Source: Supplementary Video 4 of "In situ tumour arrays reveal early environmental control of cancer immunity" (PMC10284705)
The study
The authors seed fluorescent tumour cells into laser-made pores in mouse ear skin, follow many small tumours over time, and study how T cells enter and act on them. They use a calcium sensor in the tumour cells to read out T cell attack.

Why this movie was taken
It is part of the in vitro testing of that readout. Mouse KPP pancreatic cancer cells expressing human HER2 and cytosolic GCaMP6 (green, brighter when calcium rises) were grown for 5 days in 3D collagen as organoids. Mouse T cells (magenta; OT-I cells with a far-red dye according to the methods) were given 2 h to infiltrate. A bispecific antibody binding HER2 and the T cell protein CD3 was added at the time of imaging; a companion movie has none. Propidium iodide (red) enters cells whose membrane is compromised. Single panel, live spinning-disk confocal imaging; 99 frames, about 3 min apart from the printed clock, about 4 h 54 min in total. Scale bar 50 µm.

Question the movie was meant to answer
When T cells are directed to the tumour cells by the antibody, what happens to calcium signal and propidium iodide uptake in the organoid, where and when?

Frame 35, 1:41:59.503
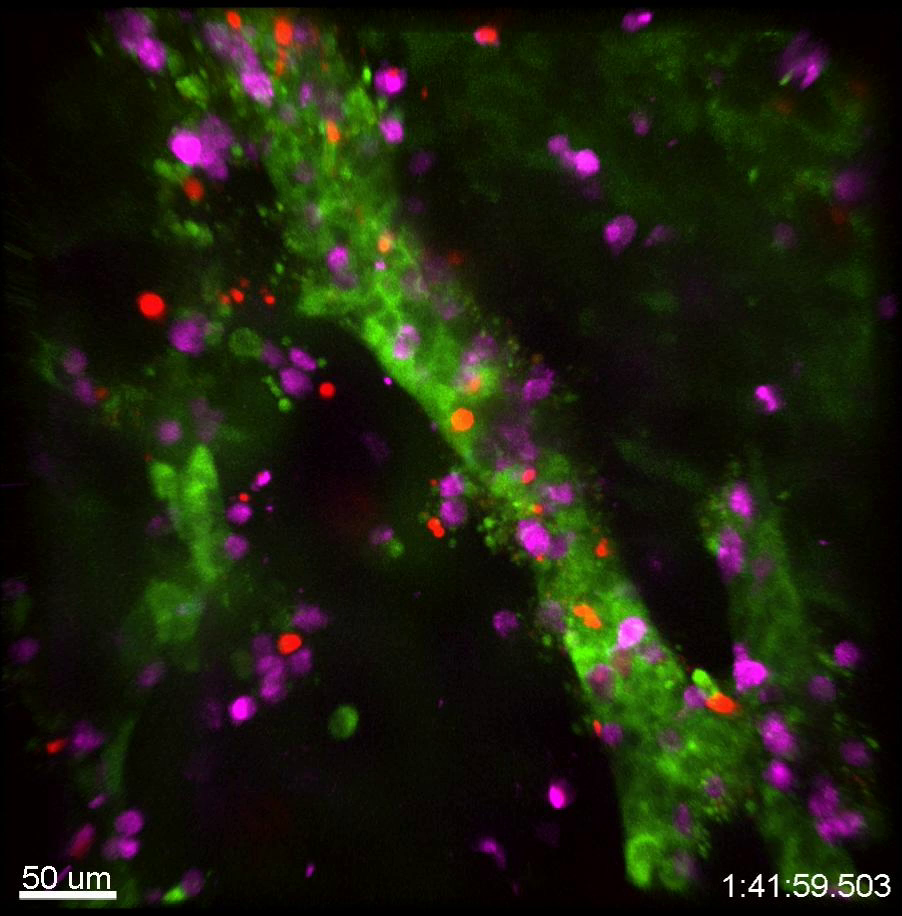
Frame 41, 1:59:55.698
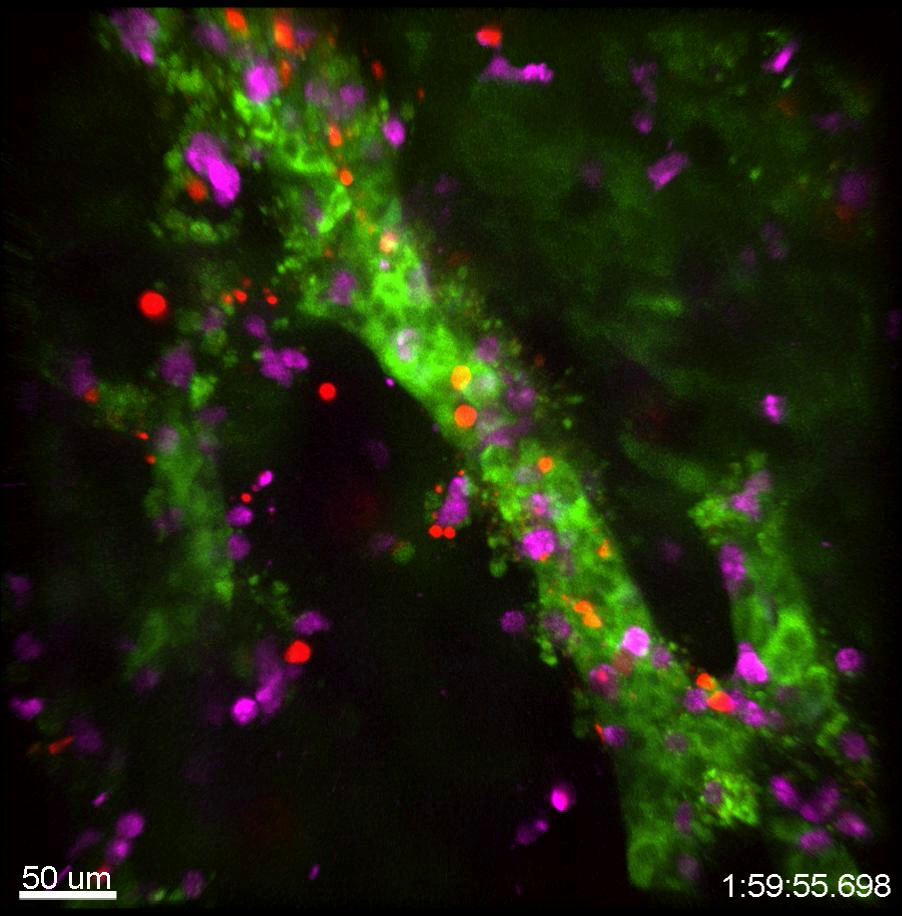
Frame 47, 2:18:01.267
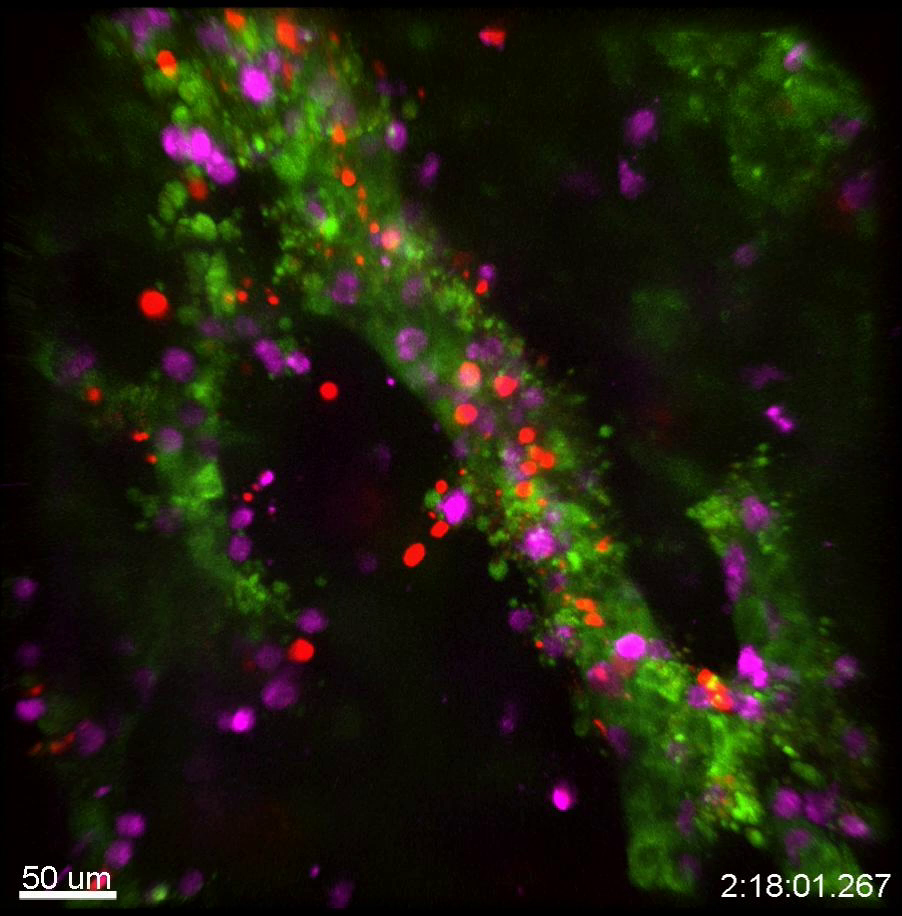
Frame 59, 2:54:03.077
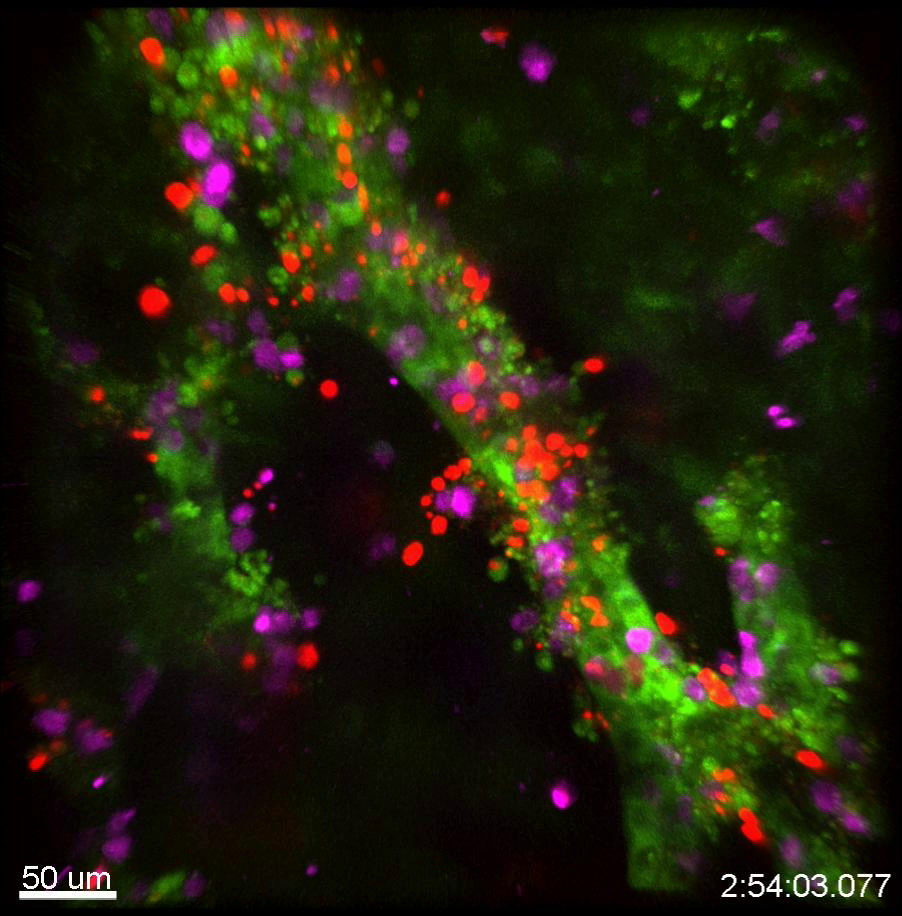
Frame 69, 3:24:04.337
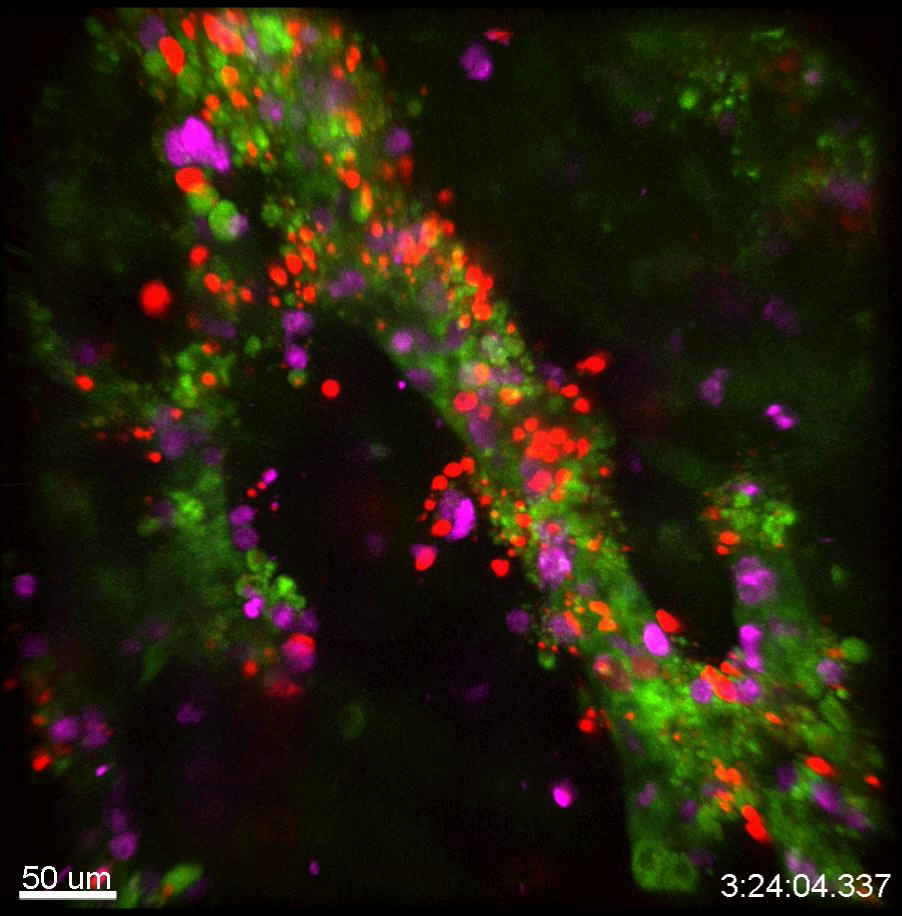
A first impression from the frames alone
Dead material forms a single file along the inside of the cord, as if it follows a hidden lumen or cleft. Seen: one elongated propidium iodide body sits in the upper cord by about 1:39. A thin faint line of dye extends below it at 1:48. By 1:57 to 2:06 there are two bodies plus a trail of small dots. By 2:30 to 2:54 they form a row of elongated bodies about 60 µm long, parallel to the cord axis, while GCaMP tissue beside the row still excludes dye. The notes describe death at edges and near T cells but not this line. Known: pancreatic ductal epithelium can form lumens, and dying cells can be extruded into them. Inference: the cord may hide a lumen or seam that collects extruded cells, DNA or nuclear fragments. Alternatively, one T cell crawling along a seam may have killed cells in sequence, or one death may have predisposed the next neighbour.

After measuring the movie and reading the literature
Dead tumour cells appear in a short row
In one tumour cord attacked by T cells, six dye-filled dead bodies appear in mixed order and form a row about 54 µm long, five of them close to where they end up, but the movie cannot show whether the row follows a hidden seam, a T cell's earlier path or chance.

What cannot be tested comes first: without z-sections or lumen markers this movie cannot say why the row forms, and it is one row in one cord.

The first reader saw a file of dead material inside a tumour cord during antibody-directed T cell attack. It is there. From about 1:33 to 2:39, six propidium iodide bodies appear on a line about 54 µm long, straight to within 2 px, parallel to the near cord edge and 24-32 µm inside it in projection. Until about f62 the lanes on either side hold several-fold less dye; then death becomes general.

The bodies light up in mixed order, with no trend along the row, though six is few. Five of six stay within 8 px along the line up to f54. The sixth moves 12 px and merges with its neighbour, and the uppermost later drifts sideways. Long-range flow of debris is therefore unlikely; short shifts along a seam are not excluded. One body of six had a calcium-sensor-bright spot beforehand and a flash at dye entry; five did not.

No dark lumen is visible before onset: signal on the line equals its flanks. Synthetic clefts show that a 20% loss would have been detected but 10% would not, so a closed seam stays possible, helped by faint dots on the future line at f36-39. T cells lay for many frames against two of the six sites about 1-1.5 h before dye entry, briefly at two more, and never at the remaining two. None travelled the line during onset. Delayed killing may explain the lower bodies, not the row.

The movie is a perspective rendering: far from the centre, elongated objects mostly point to the image centre, in the control too, although one set of five does not. The row does so within 1.5 deg. That may stretch bodies, but the whole row would need a 1.43-fold magnification change, against about 1.06 suggested by the frame edges. Alignment, tested after being noticed, is modest (p 0.02-0.48 where a chain is found; none found at f41 and f48), and other short rows occur. The control has none but too few dead cells.

The paper prints this row in Extended Data Fig. 6b, without comment in what I read. Nearest known: central fault lines and central death in pancreatic cancer organoids at day 10-13, and serial T cell killing. I conclude a real, small pattern, perhaps coincidental; a seam remains at about one in four.

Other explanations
1. Hidden seam, fault line or early lumen (about 25%). For: straight row parallel to near cord edge; faint trail first; murine pancreatic cancer organoids in collagen form fault lines and central death. Against: no GCaMP-dark seam at f16-29: line/flank ratio 1.022, parallel lines 1.018 +/- 0.072. Sensitivity by synthetic clefts: a 20% loss would give 0.83-0.85 and be seen; a 10% loss gives about 0.93 and would be hidden. Thus only a clear dark cleft is excluded, not a thin or closed seam. Off-midline; published lumen phase day 10-13, this culture day 5. F2's short shift along the row is mildly in favour.
2. T cell killing along an earlier path (about 13%). For: a T cell was within 8 px of F2 at f1-13 and of G at f1-19 (2 of 6 sustained; A and F1 brief), then both took up dye about 1-1.5 h later. Against: C and D had no T cell within 8 px before onset; no far-red cell travels along the line at f15-54.
3. One death triggering the next (about 5%). Against: onsets skip along the row; rho 0.06-0.23.
4. Perspective column as whole cause (about 5%). For: row 69.0 deg, image centre direction 70.5 deg. Against: needs 1.43-fold magnification change; frame edges imply about 1.06 for the stack (arithmetic inferred). It can add elongation and apparent straightness.
Remainder: unknown.

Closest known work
Nearest: PMC11269295 (opened, passages): murine pancreatic cancer organoids in collagen; central cells die (caspase-3) along branch centres and fluid opens a central fault line. Same: tumour type, collagen, internal death in branches. Differs: spontaneous, day 10-13, no T cells, lumen demonstrated.
PMC9445099 (opened, passages): same system; fault lines, microlumens, extrusion of apoptotic cells. Same differences.
PMC8410835 (opened, passages): T cells in 3D collagen serially kill neighbouring targets after lagged sublethal calcium hits. Differs: no row or cord.
PMC9079111 (opened, passages): PI-stained extruded dead cells in gut organoid lumens; no T cells.
PMC8771540, PMC9849137 (not opened; abstract openings).
Left as new: only a row of T-cell-era deaths inside a day-5 cord, n = 1, already printed without comment.

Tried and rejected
Debris sliding down a channel: not supported for 5 of 6; F2's 12 px shift keeps short-range movement open. Ordered wave: no trend, n = 6. T cell travelling the line during onset: not seen. Clear dark lumen (20% or more signal loss): not seen; thinner cleft untestable. Pure depth column: rejected on magnification. Uniqueness of the row: not established. Calcium spot or flash as general precursor: rejected, 1 of 6. Limits: no z-stack; display-encoded colours; PI estimate distorted in saturated green flashes such as f40; jitter null can preserve a row; detector misses the visible row at f41 and f48.

